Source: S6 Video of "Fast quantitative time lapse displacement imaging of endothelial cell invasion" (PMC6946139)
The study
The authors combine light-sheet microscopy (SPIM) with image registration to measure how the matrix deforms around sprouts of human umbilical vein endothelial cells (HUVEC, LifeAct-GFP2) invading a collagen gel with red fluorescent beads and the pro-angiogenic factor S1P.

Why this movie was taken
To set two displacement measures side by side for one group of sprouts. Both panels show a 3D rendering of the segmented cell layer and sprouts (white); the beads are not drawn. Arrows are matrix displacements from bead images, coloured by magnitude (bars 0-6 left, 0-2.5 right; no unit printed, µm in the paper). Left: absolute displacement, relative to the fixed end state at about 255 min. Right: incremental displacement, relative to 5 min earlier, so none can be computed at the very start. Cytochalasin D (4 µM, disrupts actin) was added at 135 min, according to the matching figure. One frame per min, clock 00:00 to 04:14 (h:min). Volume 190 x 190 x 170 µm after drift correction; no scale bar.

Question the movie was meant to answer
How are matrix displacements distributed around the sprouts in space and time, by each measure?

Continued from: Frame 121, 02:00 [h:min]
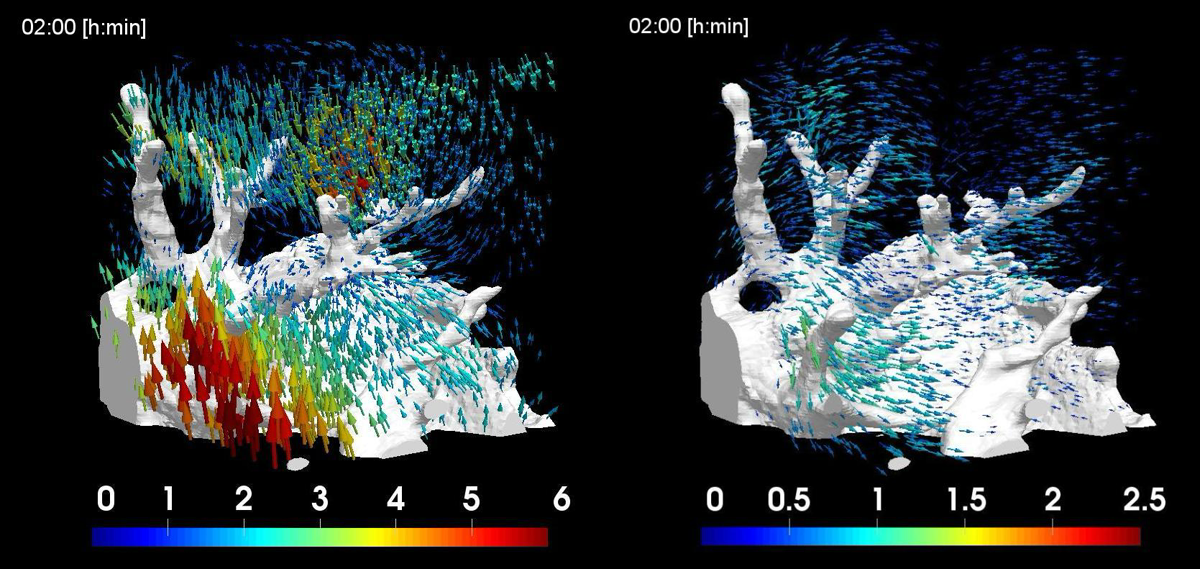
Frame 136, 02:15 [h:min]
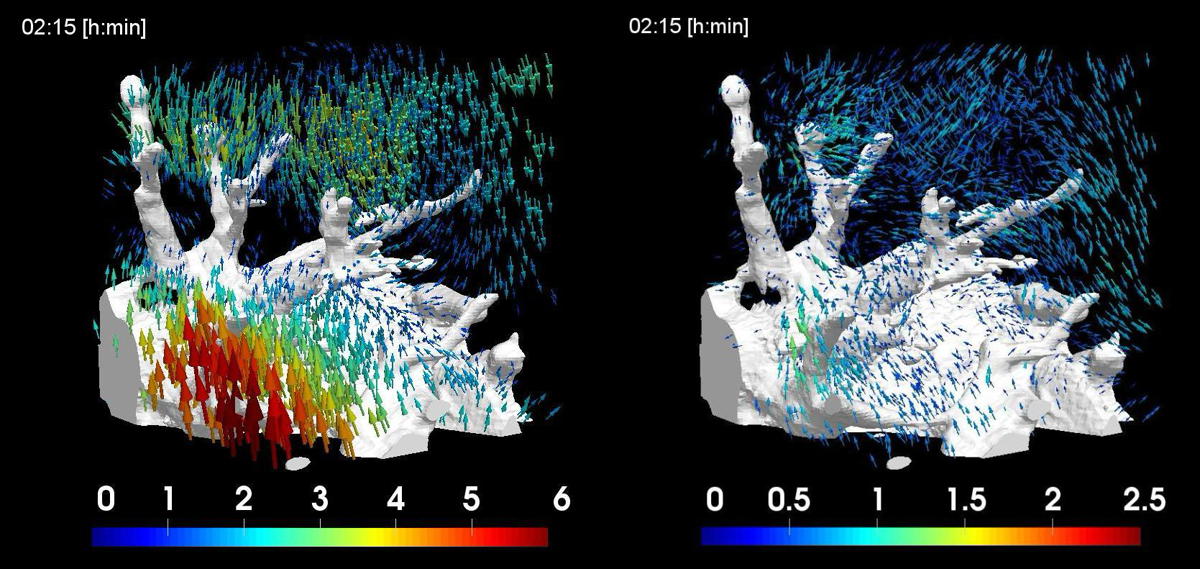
The central sprout lost much of its grip on the collagen before cytochalasin D could act. Between about 02:02 and 02:05, increments reached about 2 µm beyond its tip, and the largest absolute offsets there fell from 5-6 to about 3 µm. This abrupt unloading after slow loading repeats the attach-pull-slip pattern. From about 02:07 a thin tip rose and then appeared as a separate fragment before disappearing. It could be an extending process with a neck too thin to segment, or shed cell material.

Around the front sprout, the left flank also relaxed from about 6 to 4-5 µm by 02:10, so traction was easing there too. The sideways motion at 02:00 was gone by 02:02, supporting a brief disturbance.

At 02:15, when the drug is due, gel across the volume moves by about 0.5-1 µm within one minute, and layer outlines roughen. Front-flank offsets rise back towards 6 µm, the opposite of the relaxation expected from losing actin tension. Disturbance during drug addition is therefore likelier than a drug response.

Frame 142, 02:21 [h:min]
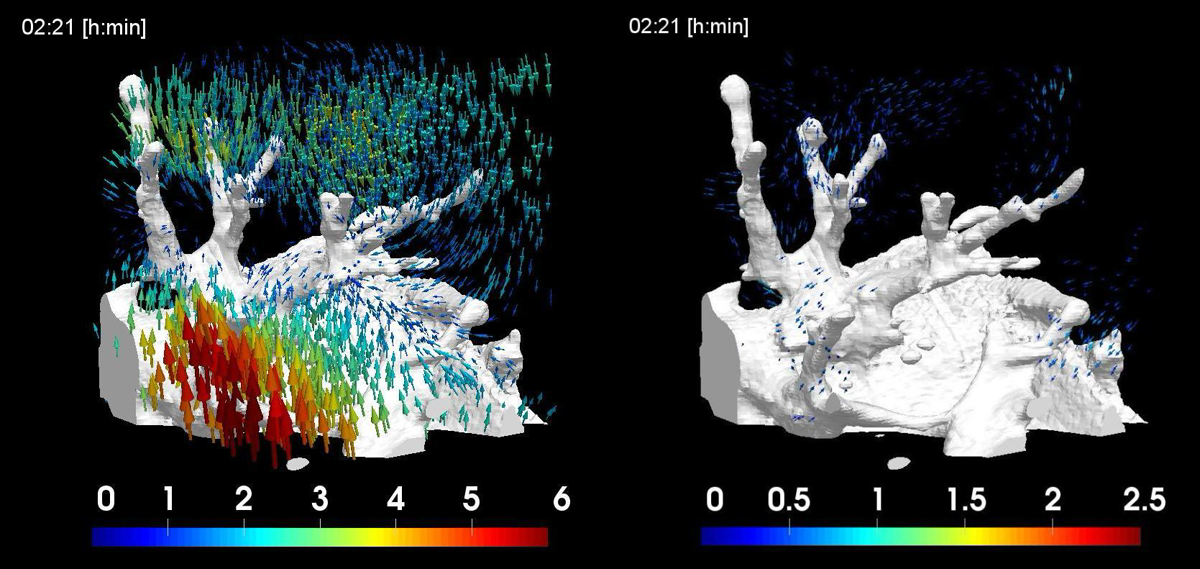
The cells still hold their load on the collagen about six minutes after cytochalasin D was due. Front-edge offsets stay near 6 µm and layer-directed offsets beyond the forked and central tips remain about 2-4 µm, with only slight easing. Increments near the forked and front sprouts grew to about 1.5 µm by 02:19, yet the absolute map hardly changed. The moving five-minute reference explains this: the gel had been relaxing just before 02:15, then stepped back toward the cells. Once the reference reached 02:15, increments fell mostly below 0.5 µm.

That step has persisted, so it was more than a passing registration error. Its converging pattern allows a brief contraction, although a lasting shift from drug addition remains possible.

In other work cytochalasin D caps filament barbed ends and disrupts actin within minutes, so the drug may still be mixing and diffusing into the gel. The central tip remains blunt and two-lobed. The long opposite-side sprout looks more beaded, possibly early actin disruption, but segmentation could also produce this.

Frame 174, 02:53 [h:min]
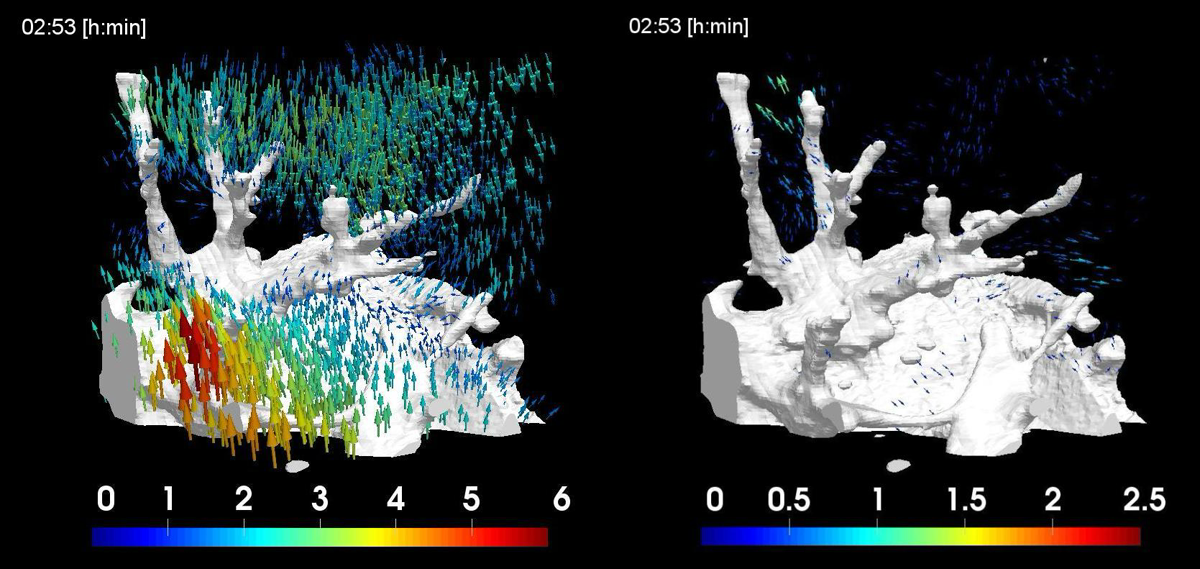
The cells still pull and protrude up to 38 minutes after cytochalasin D was due, so any loss of actin function is slow or incomplete. Front-edge offsets eased from about 6 µm between 02:26 and 02:42, and its centre is now near 4-5 µm. Its left flank recovered to 5-6 µm by about 02:50, while the largest offsets beyond the central tip eased from about 3.3 to 2.7 µm. Gradual front relaxation could reflect actin disruption, but the flank's reloading argues against a uniform collapse of tension.

The forked sprout lengthened and slimmed steadily, and the central tip reshaped from two lobes to a cone, then a knob, beneath a recurring small fragment. This probably means actin turnover continues, perhaps because little drug has penetrated the gel, and it weakens my reading of beading as early disruption.

Gel beside the forked stem moved outward by about 1.5 µm around 02:33, then partly back by 02:37-02:40, suggesting brief slip and regrip. After that burst, increments stayed at or below about 1.2 µm. The thin cell strand bridging the gap beside the leftmost sprout's base breaks from about 02:37, by retraction or because it is too faint to segment. The leftmost tip's flat top probably marks the volume boundary.

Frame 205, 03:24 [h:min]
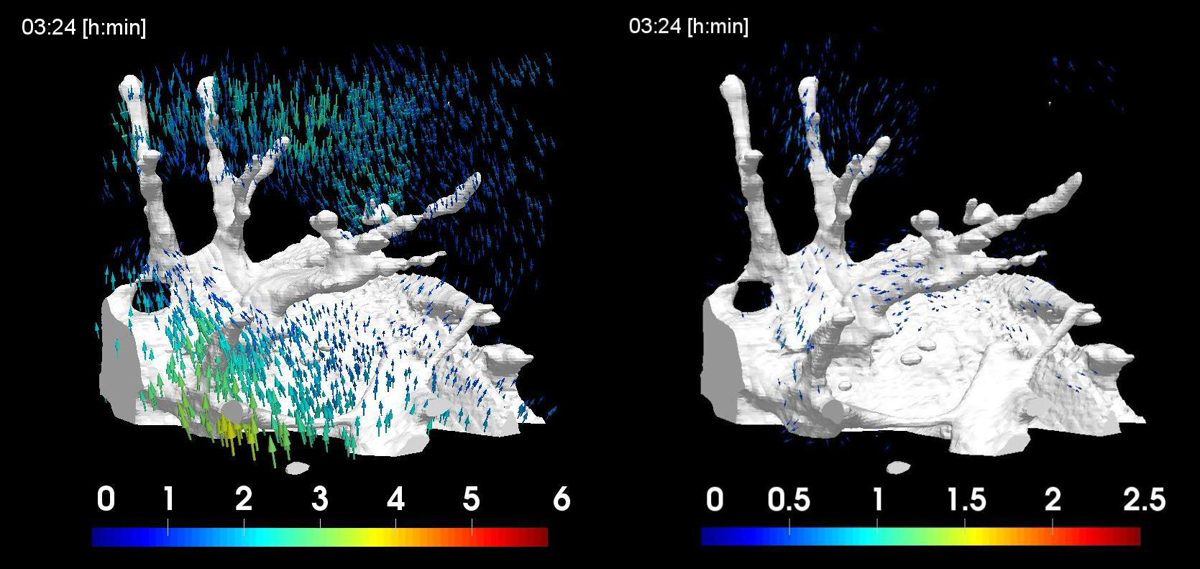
The cells are now letting go of the collagen slowly and over most of the volume, the clearest candidate so far for a delayed cytochalasin D effect. Offsets on the front's left flank fell steadily from 5-6 µm to about 2-3 µm, so its earlier recovery was temporary. Gel on the opposite side fell from about 2 µm to below 1 µm in many places, and gel beyond the central tip eased to about 2 µm. Increments stayed mostly below 0.5-0.8 µm and peaked near 1.2 µm, with none of the 1.5-2 µm bursts that recurred before the drug. The absolute offsets must approach zero as the reference time nears, but the incremental map does not depend on that reference. Its quiet is therefore the better sign that abrupt pulling and slipping have subsided, as gradual actin disruption would predict. A quiet spell near 01:33 without drug still urges caution.

The central tip collapsed from a tall knob to a low, rounded lobe, mainly after 03:08, and the leftmost tip became rounded by 03:19, suggesting slight withdrawal from the volume boundary. The forked sprout nevertheless lengthened slightly, so protrusion probably has not stopped everywhere. The other sprouts largely keep their shape, showing that form can outlast much of the traction.

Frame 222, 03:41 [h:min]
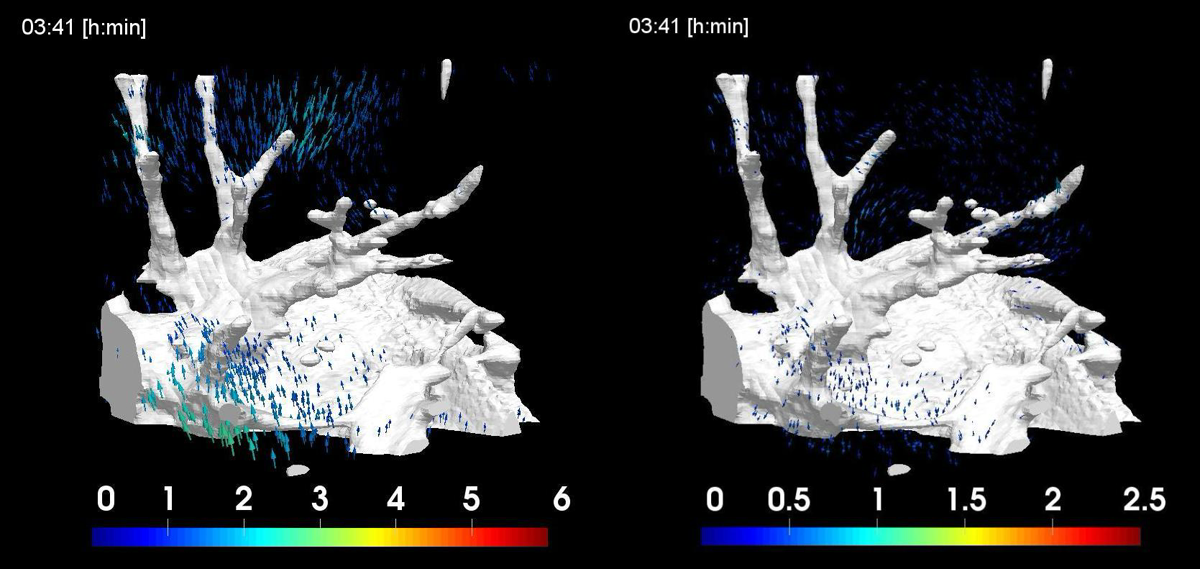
The cells keep unloading the collagen gradually, and the opposite side is now almost at its end state. Arrows there thin out or vanish by 03:41, gel beyond the central tip falls from about 2 µm to below 1 µm in many places, and front-edge offsets fall from about 3-4 to 2-3 µm. Increments stay mostly below 0.5 µm, with brief local patches near 0.8-1 µm. Draining of actomyosin tension would fit. The approaching reference makes the falling offsets weak evidence for cytochalasin D, but the continued lack of large increments supports it. Beyond the forked sprout's side branch, about 1.5-2 µm persists, so unloading is uneven.

Protrusion continues meanwhile. The leftmost and forked tips meet the volume boundary by 03:30, so the leftmost sprout's withdrawal I suggested was short-lived. The central lobe broadens, then sends up a knob and becomes forked. Some actin assembly therefore probably persists while net traction declines. The thin cell bridge beside the leftmost sprout's base, which had looked whole around 02:57-03:15, is broken again from about 03:30, through retraction or loss of a faint strand from the segmentation.

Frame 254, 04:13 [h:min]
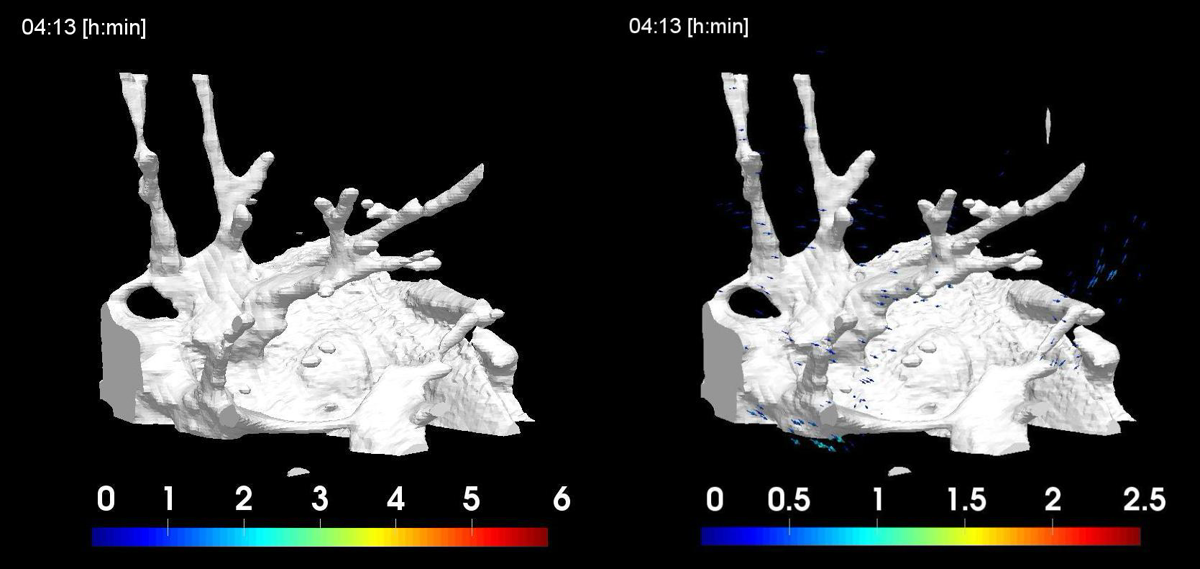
The forked sprout's side branch retracts and probably lets go of the collagen beyond its tip. The branch tapered by 03:52, then became shorter and blunter by 03:57. Over those minutes the layer-directed offset beyond it fell from roughly 1-1.5 µm to below 1 µm, while an outward incremental patch of about 0.7-0.9 µm appeared there. This local match suggests adhesion failure and elastic recoil. Cytochalasin D may have helped, but similar releases preceded it.

Elsewhere, front-edge offsets faded from 2-3 µm, and almost no absolute arrows remain by 03:59. That is expected near the end-state reference and does not show zero traction; arrows below about 0.9 µm are not drawn, and a companion surface map of these sprouts still shows 0.5-1 µm on about a sixth of the cell surface at 04:00. Increments of about 0.8-1 µm at the front edge at 04:08 and 04:09 suggest slight residual gel motion. The incremental panel then repeats its 04:09 image, so it says nothing about later motion.

The central sprout reshaped into an upright Y, so the cells can still remodel. The bridge beside the leftmost sprout's base was complete again by 03:46 and then persisted, making its earlier openings more likely a segmentation loss than lasting retraction.

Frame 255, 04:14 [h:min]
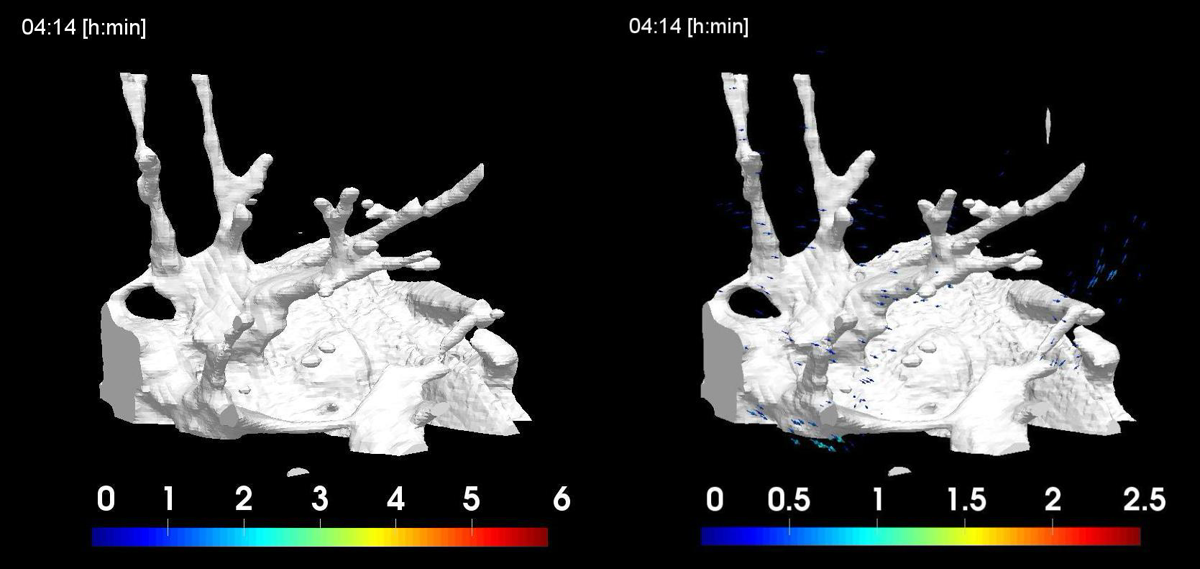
The endothelial cells show no clear change in this last minute. The leftmost and forked sprouts still reach the volume boundary, the central sprout keeps its Y shape, and only fine relief on the layer and the rim of the gap beside the leftmost sprout shift slightly, within segmentation flicker.

The absolute map is empty because the gel is essentially at its reference state, so it cannot show whether the cells still pull. The incremental panel, with up to about 0.8-1 µm at the front edge, has been the same image since 04:09, cells included, so it adds no evidence of continuing motion.

Nearly two hours after cytochalasin D was due, the sprouts therefore remain standing although much of the earlier displacement has gone. The paper's companion sprout also stays upright for hours after a relaxing agent, while its LifeAct signal turns punctate and its shape nearly freezes. Partial loss of actomyosin tension is plausible here, but without an untreated control the drug's share remains unresolved. Even a relaxed end state may hold permanent remodelling, because cytochalasin D left residual strain in collagen pulled on by breast cancer cells [PMC5635002].

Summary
HUVEC sprouts invade collagen by extending actin-rich protrusions and, probably, by pulling on fibres through integrins and myosin. The gel carries displacement well beyond the cells. Abrupt converging movements, one within the minute before 00:15 and one around 00:35-00:36, raised front-edge offsets above 6 µm. Contraction is possible, but sample disturbance is not excluded. The front and forked sprouts partly released around 00:46-00:48. The central sprout loaded its gel repeatedly, with abrupt releases around 00:50-00:52 and 02:02-02:05. Meanwhile, an opposite-side sprout retracted (00:54-01:12), while the forked and leftmost sprouts grew taller.

Cytochalasin D, due at 02:15, caused no immediate collapse: front offsets were still 5-6 µm in places at 02:53. Offsets then declined gradually, and almost no absolute arrows remained by 03:59. The absolute map must reach zero at its end-state reference, so that fall proves little. The incremental map is independent of it: bursts above about 1.3 µm recurred before the drug with gaps of up to about 30 min after 01:00, but none followed 02:33. This supports a slow drug effect on pulling and slipping, without an untreated control to settle it. The sprouts remained standing at 04:14.

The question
Largely answered for distribution. Absolute displacement is broad, coherent and long-lasting: strongest at the front edge, with layer-directed patches beyond the central and forked tips (00:36, 01:33, 02:53). Incremental displacement is brief and usually more local. It exceeds 2 µm around the front and forked sprouts at 00:36, but is mostly below 0.5 µm at 01:33, while the front still holds about 6 µm. Together they separate held deformation from current movement. The mechanical meaning is less clear. The end state may keep some tension or permanent remodelling, as in other collagen work with cytochalasin D [PMC5635002]. Five-minute increments keep counting a past step (00:19-00:20), volume-wide shifts add to both maps, absolute arrows below about 0.9 µm are not drawn, and the incremental panel repeats from 04:09. Neither map measures force.

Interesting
1. The central sprout alternated slow loading with sudden recoil (00:47-00:52, 01:19-02:05). This could reflect adhesion turnover, or a "clutch" that slips. Confidence is moderate. Image integrin or paxillin with beads at shorter intervals, and inhibit myosin II.

2. Sprout elongation and traction were only loosely linked. The leftmost sprout lengthened with little nearby gel motion by 01:12, and the forked sprout was taller at 02:53 than at 01:33, despite the drug. Protrusions may follow paths already cleared, or the drug may act slowly: a companion sprout kept changing shape for about an hour after a relaxing agent. Confidence is moderate for the decoupling, low for the cause. Track tips and collagen together, vary the drug dose, include vehicle controls, and inhibit MT1-MMP.

3. A gap spanned by a thin cell bridge appeared beside the leftmost sprout's base at about 00:45 and had widened by 02:00. The bridge broke repeatedly (about 02:37-02:53 and 03:30-03:44) yet was whole at 04:14. It could be a strand lifting off the layer, junction remodelling or an early lumen. Confidence is low because segmentation may lose thin strands. Image membrane, VE-cadherin and collagen together.

